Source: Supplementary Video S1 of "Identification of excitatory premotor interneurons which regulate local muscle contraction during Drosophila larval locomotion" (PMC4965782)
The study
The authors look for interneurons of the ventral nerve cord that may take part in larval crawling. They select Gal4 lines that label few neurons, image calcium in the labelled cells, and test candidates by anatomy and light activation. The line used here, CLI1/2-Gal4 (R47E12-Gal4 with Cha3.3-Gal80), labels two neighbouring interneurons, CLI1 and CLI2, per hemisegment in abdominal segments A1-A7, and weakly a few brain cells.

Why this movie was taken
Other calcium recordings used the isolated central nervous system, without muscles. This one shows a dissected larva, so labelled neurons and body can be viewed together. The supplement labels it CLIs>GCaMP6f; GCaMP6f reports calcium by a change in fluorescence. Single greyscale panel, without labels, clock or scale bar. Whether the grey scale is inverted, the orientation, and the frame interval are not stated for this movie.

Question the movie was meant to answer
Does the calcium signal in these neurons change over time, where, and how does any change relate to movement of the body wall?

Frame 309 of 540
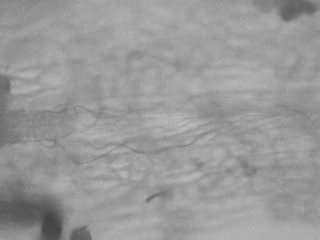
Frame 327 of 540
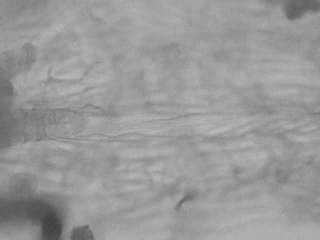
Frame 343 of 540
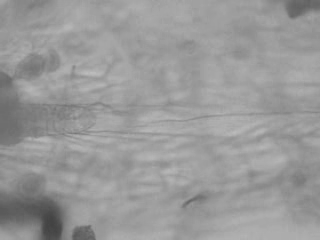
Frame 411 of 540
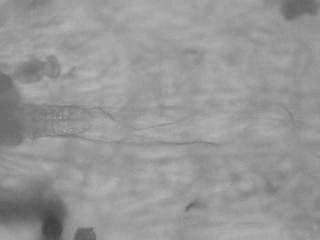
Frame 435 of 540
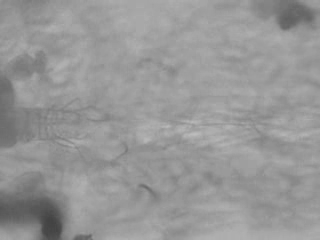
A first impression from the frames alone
A separate, transient lateral-wall movement occurs between the second and third waves. Seen: in the recovery after wave 2 the hook steepens and moves tailward (343 to 369), then flattens and moves back headward by 385, and holds nearly still to 400. The rounded spot beyond it barely moves between 354 and 369. At comparable times after wave 1 (151-200) the hook only creeps tailward to a plateau and stays flat. The main wave does not move the hook until about 411-416. Inference: this is a local, reversible event, perhaps brief contraction or twisting by lateral or transverse muscle, not part of the travelling wave. It weakens the notes' simple account that lateral wall merely lags, because a lagging recoil should not reverse. A passive settling of a loose structure remains possible.

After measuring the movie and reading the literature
Body wall narrows all at once before wave
In one dissected larva, the flick of a small hook on the body wall is not a private local twitch: as the third crawling wave starts at the tail, both sides of the mid-body shift toward the midline together, more than before the other two waves, and the loosely held hook exaggerates that shift.

What could not be tested comes first. Muscle identity, muscle calcium and repetition in other larvae are out of reach: S6 is quiescent and S7 is light-driven. The cause below is therefore inferred, from one abrupt event in one larva, in 1 of 2 fully filmed between-wave intervals.

The hook's path is real. It moves tailward and steepens from 343 to 372, then moves headward and flattens by 388. But its context was misread. From 343 to 371 the preparation as a whole recoils tailward, including the spot called still. The reversal starts at about 372, as the tail wall begins its headward pull for wave three. The hook then stays flat instead of returning. So this is recoil followed by wave onset, and most of the first reader's own refutation test is met.

Two residues remain. The hook overshoots its neighbours by about 4 pixels and pivots about its blurred end, as a stub attached at one end would. And the mid-body wall on both sides shifts toward the midline. Unsmoothed patch tracks put the upper side 2.6 pixels down and the lower side 2.5 pixels up, with half-time at frame 381 or 382 in 6 of 6 positions along the body. This part does not travel. Here the first reader was partly right: a transverse movement outside the travelling sequence exists, though it is broad, not local.

Compared at equal tail displacement, narrowing was 2.3, 0.7 and 5.1 pixels before waves one, two and three. That speaks for a variable active component. Against it, the waves partly converge later, the tail pulled faster before wave three, and an elastic sheet can also move at once. I put an active cause near 45% and passive mechanics near 35%. The lower lateral band lengthens while the ventral strip narrows, which suits release of lateral transverse muscle, or ventral oblique contraction, more than lateral transverse contraction. The upper band lengthens far less. No cord calcium burst is visible during the step, with weak sensitivity.

The source paper uses the video only to state that activity accompanies the wave; Figures 1, 2, 6, 7 and the supplement plot nothing like this. PMC10409504, from the same laboratory, reports synchronous transverse-muscle contraction between waves, variable in duration, overlapping early posterior contraction. PMC4980426 describes a phase lag within the wave instead. What is left as new is small: one example of a simultaneous bilateral shift at wave onset, seen only as wall motion.

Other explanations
Purely passive wall mechanics at wave onset, varying with tail speed or starting posture: about 35%. For: convergence later in the wave and a faster tail pull. Against: 5.1 against 0.7 px at the same tail displacement.
A private contraction of one lateral or transverse muscle at the hook (first reader): about 6%. For: 4 px hook residual. Against: both sides shift together over x 95-275; the band around the hook lengthens transversely.
Debris sliding freely over the wall: about 6%. For: its resting x differs before each wave (about 196, 204, 197) and its tip swings. Against: it follows the wall through three waves and pivots.
Head or anterior movement pulling the wall: about 5%. For: the imaginal-disc-like object goes about 4 px headward, 379-388. Against: headward displacement is greatest at the tail, 12.9 px at x295 against 2.7 at x100.
Camera, focus or light artefact: about 3%. Against: lower-left fixed objects move under 1 px. For: the top-right object drifts 2 px, and a brightness step falls at 387-393; neither starts at 372.

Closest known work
PMC10409504 (opened, passages; Hasegawa and Nose are co-authors): lateral transverse muscle LT2 contracts synchronously in A2-A7 only between waves, with duration and amplitude that vary with the interwave, and posterior longitudinal muscles already contract in that phase. Same: simultaneous, many-segment transverse change near tail contraction, varying between strides. Differs: identified muscles in intact larvae; here wall displacement in one fillet, and the lateral band lengthens. Left as new: only that such a simultaneous shift, opposite in sign to LT shortening, can be read from this movie.
PMC4980426 (opened, passages): transverse muscles contract about 42 degrees after longitudinal ones in the same segment. Differs: a phase lag within a travelling wave, not a simultaneous shift.
PMC6572865 (not opened; abstract): feedback neurons linked to transverse-muscle excitation.

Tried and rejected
Local-only motion: rejected by 12-patch tracking and dense flow. Stationary spot: rejected. Reversible event: the hook holds its flat state to about 400 and the strip stays narrow (-2.7 at 390, -2.2 at 396, -3.3 at 402), so this is a step into the wave, not a full return. Flow smoothing as the source of simultaneity: rejected, because unsmoothed patches give the same half-time. Axial pull alone: weakened, not excluded. Brightness step as cause: rejected. Lateral transverse contraction at the step: not favoured, since the lower lateral band lengthens; the upper band does so only 1.1 px, so this is asymmetric. Identification of that band with LT muscles is by rough scaling from S6. Measurements against my reading: later convergence of the three waves, one slow lower-wall patch, unequal upper and lower lateral bands, 2 px drift of the top-right object. Flow along the thin floating nerve (y 95-125) was not used.

